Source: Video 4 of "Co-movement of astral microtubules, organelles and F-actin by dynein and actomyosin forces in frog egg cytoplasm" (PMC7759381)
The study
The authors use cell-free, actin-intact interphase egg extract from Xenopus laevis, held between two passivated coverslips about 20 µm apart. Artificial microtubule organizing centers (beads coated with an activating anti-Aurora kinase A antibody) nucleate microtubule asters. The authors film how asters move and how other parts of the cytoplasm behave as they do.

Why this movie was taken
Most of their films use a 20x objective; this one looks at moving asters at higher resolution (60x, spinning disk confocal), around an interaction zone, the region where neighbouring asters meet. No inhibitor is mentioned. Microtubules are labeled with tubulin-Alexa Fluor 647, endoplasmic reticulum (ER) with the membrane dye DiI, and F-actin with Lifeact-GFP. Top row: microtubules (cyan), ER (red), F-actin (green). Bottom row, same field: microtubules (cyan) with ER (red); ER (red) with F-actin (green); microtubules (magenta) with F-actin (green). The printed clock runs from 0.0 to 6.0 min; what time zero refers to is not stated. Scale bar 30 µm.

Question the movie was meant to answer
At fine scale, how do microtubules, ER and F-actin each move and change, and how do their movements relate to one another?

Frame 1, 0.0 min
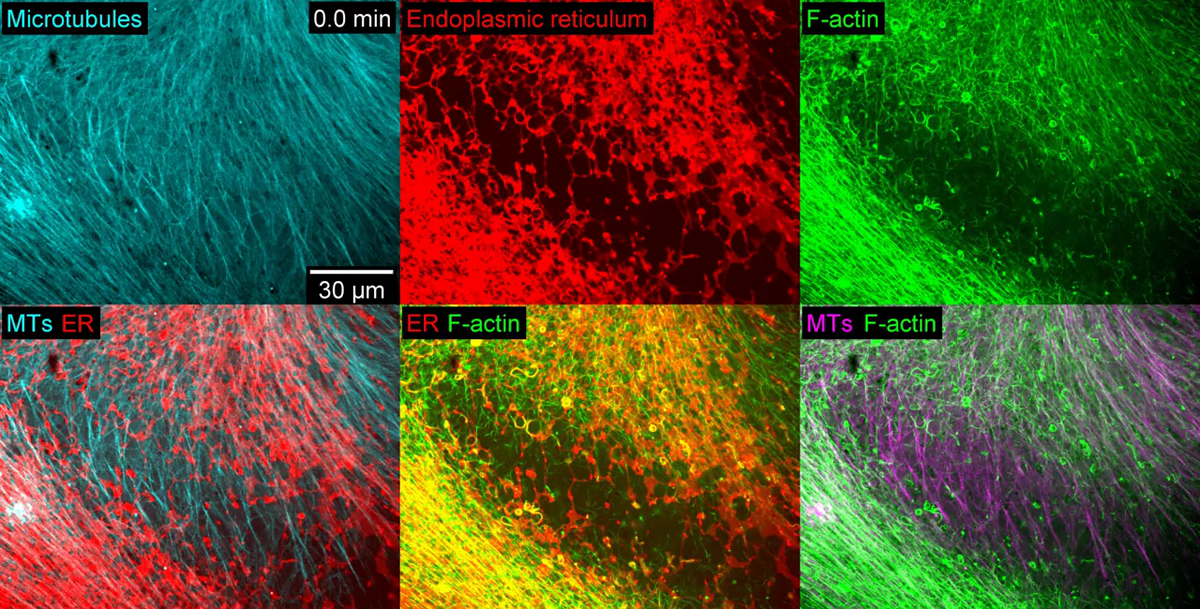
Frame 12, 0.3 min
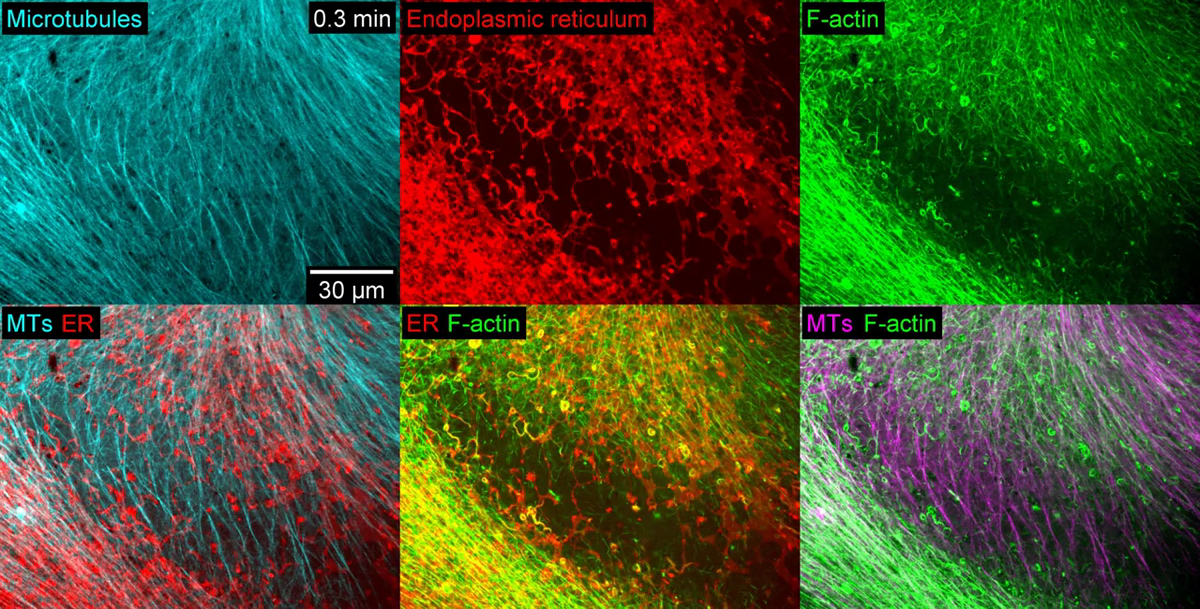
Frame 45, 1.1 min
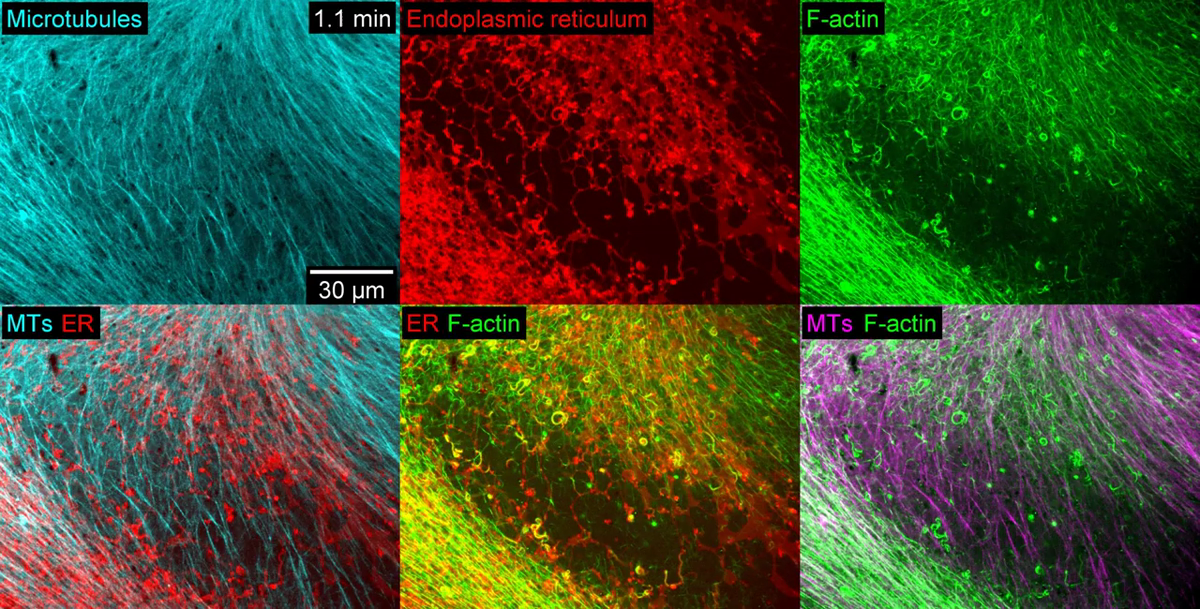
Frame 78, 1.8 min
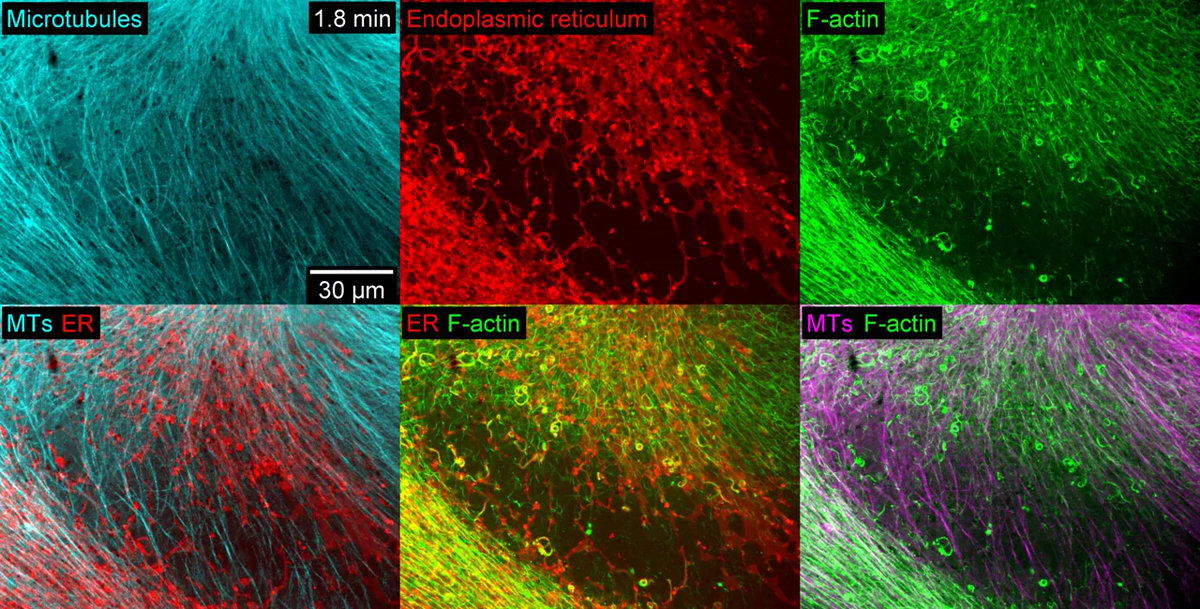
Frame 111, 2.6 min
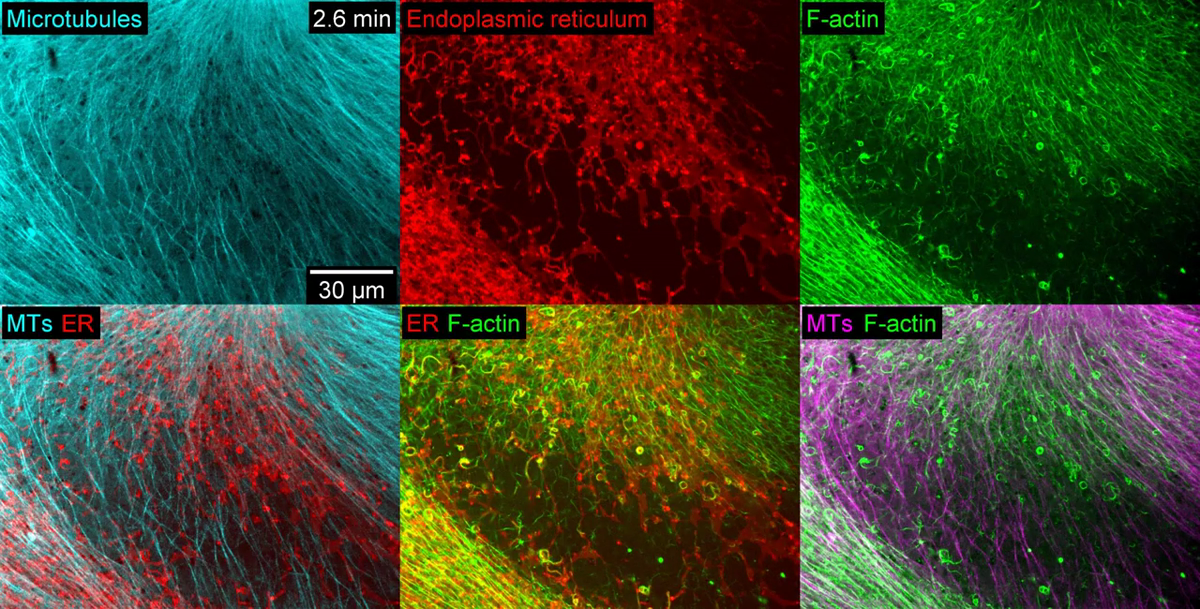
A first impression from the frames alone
A compact actin spot on DiI membrane opens into a ring several micrometres wide, then folds into a double loop. Seen: the actin signal overlaps DiI membrane, opens from a spot to a ring between about 0.7 and 1.3 min, and folds into a smaller double loop from about 1.5 to 2.2 min. It moves with its surroundings throughout. Because the shape changes without a matching change in nearby material, bulk flow alone is unlikely. Inference: actin assembly on a membrane tubule or vesicle may bend, lengthen or buckle it. The background does not mention membrane-associated actin rings. Alternatives are a flexible loop rotating into the focal plane, or actin comet-like assembly on a non-ER vesicle that also takes up DiI.

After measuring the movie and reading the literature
Actin-coated membrane coils open and fold
In frog egg cytoplasm, a tightly curled actin structure lying on membrane opens into a ring about six micrometres wide and then folds into a double loop, and at least two other objects in the same film loop or open in a similar way.

What cannot be decided comes first. This is one focal plane, with no inhibitor and no protein ER marker. Whether actin bends the membrane, and which membrane it is, are untested. No opening ring was seen in any of the three other movies opened, of which only Video 1 had the resolution.

The shape change itself is real. The object begins as a small ring or tight coil, not a dot. From about 0.3 min it unrolls with a free tail, and by 1.0-1.2 min it is an open ring about 6.3 µm wide. An inner end then curls, and a double loop follows from about 1.4 to 2 min. A corkscrew and a later spiral occupy the same place, but that they are the same object is inferred.

DiI follows the actin through these shapes, with local correlation 0.6-0.8 against 0.1-0.35 in ordinary actin regions, which argues against bleed-through. A second object loops with DiI following, and a third widens from a compact ring to a large DiI-positive ring. Beyond these three the evidence thins. Automatic tracking found 26 of 39 bright actin objects growing at least 1.4-fold and 16 of 39 shrinking again, but without a noise null; by eye many of the 14 longest were stable rings, writhing bodies or bundles. Only 26 of 39 had significant DiI. So this is not a rule for all actin curls here.

Surrounding material converges slightly while the ring opens, so passive stretching is unlikely. Whether actin is added is unclear. Raw signal rises up to 38%, then falls back; relative to falling local background it doubles; a growing body in Video 1 rises fourfold. I favour uncoiling of an existing flexible actin-coated tube, at about 55%, with rotation of a three-dimensional coil, added actin assembly and comet-like actin on another organelle as live rivals. An idea I had kept, that coils open where the actin gel thins, was measured and not supported.

The paper says only that ER and F-actin features deform; its supplementary figure shows the curls unlabelled, and Figure 3 does not resolve them. The nearest paper opened describes mitochondrial comet tails with helically intertwined contrails. What remains new is membrane loops in interphase egg extract opening and folding along their whole length, in three objects of one film. Fast volume imaging with organelle markers and actin inhibitors would decide it.

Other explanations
1. A fixed-shape coil turning through the focal plane. For: a helix looks like a ring end-on and a zigzag side-on; one plane is filmed in a roughly 20 µm deep chamber; DiI signal drops while the ring is open. Against: a turn widens progressively and a free inner end curls. Sufficient alone about 20%; not tested in depth.
2. Comet tails or paired helical contrails on a non-ER organelle also stained by DiI. For: known on mitochondria; a curved actin body grows in Video 1. Against: DiI follows the whole loop, not one end. About 25%, overlapping the main reading.
3. Local actin assembly lengthening the structure. For: normalised actin 138 to 275, raw up to +38%. Against: raw signal returns to 18.4k while still extended. About 25%, overlapping.
4. Bulk flow. Against: slight convergence while opening. Under 5%.
5. Bleed-through or bleaching. Against: low actin-DiI correlation elsewhere. About 3%.
6. Membrane debris or myelin-like tubes from preparation. Untested; about 15%, overlapping.

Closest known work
Nearest opened: PMC11076292 (passages). Actin clouds and comet tails on mitochondria in metaphase or nocodazole-treated cells, often two parallel or helically intertwined contrails. Same: helical actin on an organelle. Left as new: DiI-positive loops in interphase egg extract that open and fold with membrane following the whole curve.
PMC7759381 (source, opened): same movie; general statement that ER and F-actin features deform.
PMC11245118 (passages): ER-anchored formin INF2 makes actin at ER-organelle contacts; fission sites, no coiling in passages read.
PMC13640693 (passages): F-actin and organelles clear from the midplane in the same kind of extract; no coils in passages returned.
PMC8465277 (passages): extract review; nothing relevant returned.
PMC9274145 (abstract only): branched actin can extend along endosome buds; no coils in abstract.
Endosome rocketing in egg extract is recalled from memory; search did not return it.

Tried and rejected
Dropped: that coils open mainly where bulk actin thins near the gap. Measured, it went the other way if anything: openers sat in relatively brighter actin, 1.32 against 1.07, p=0.09, 26 against 13 tracks. Dropped: that all bright actin objects carry DiI (26 of 39). Dropped: contour length as proof of growth, rings becoming commoner with time (24 to 51 to 36 objects while the display dims), and reversible recoiling as established, since late identity is inferred. Rejected: bleed-through, duplicated frames as pauses, bulk stretching, featureless starting spot.

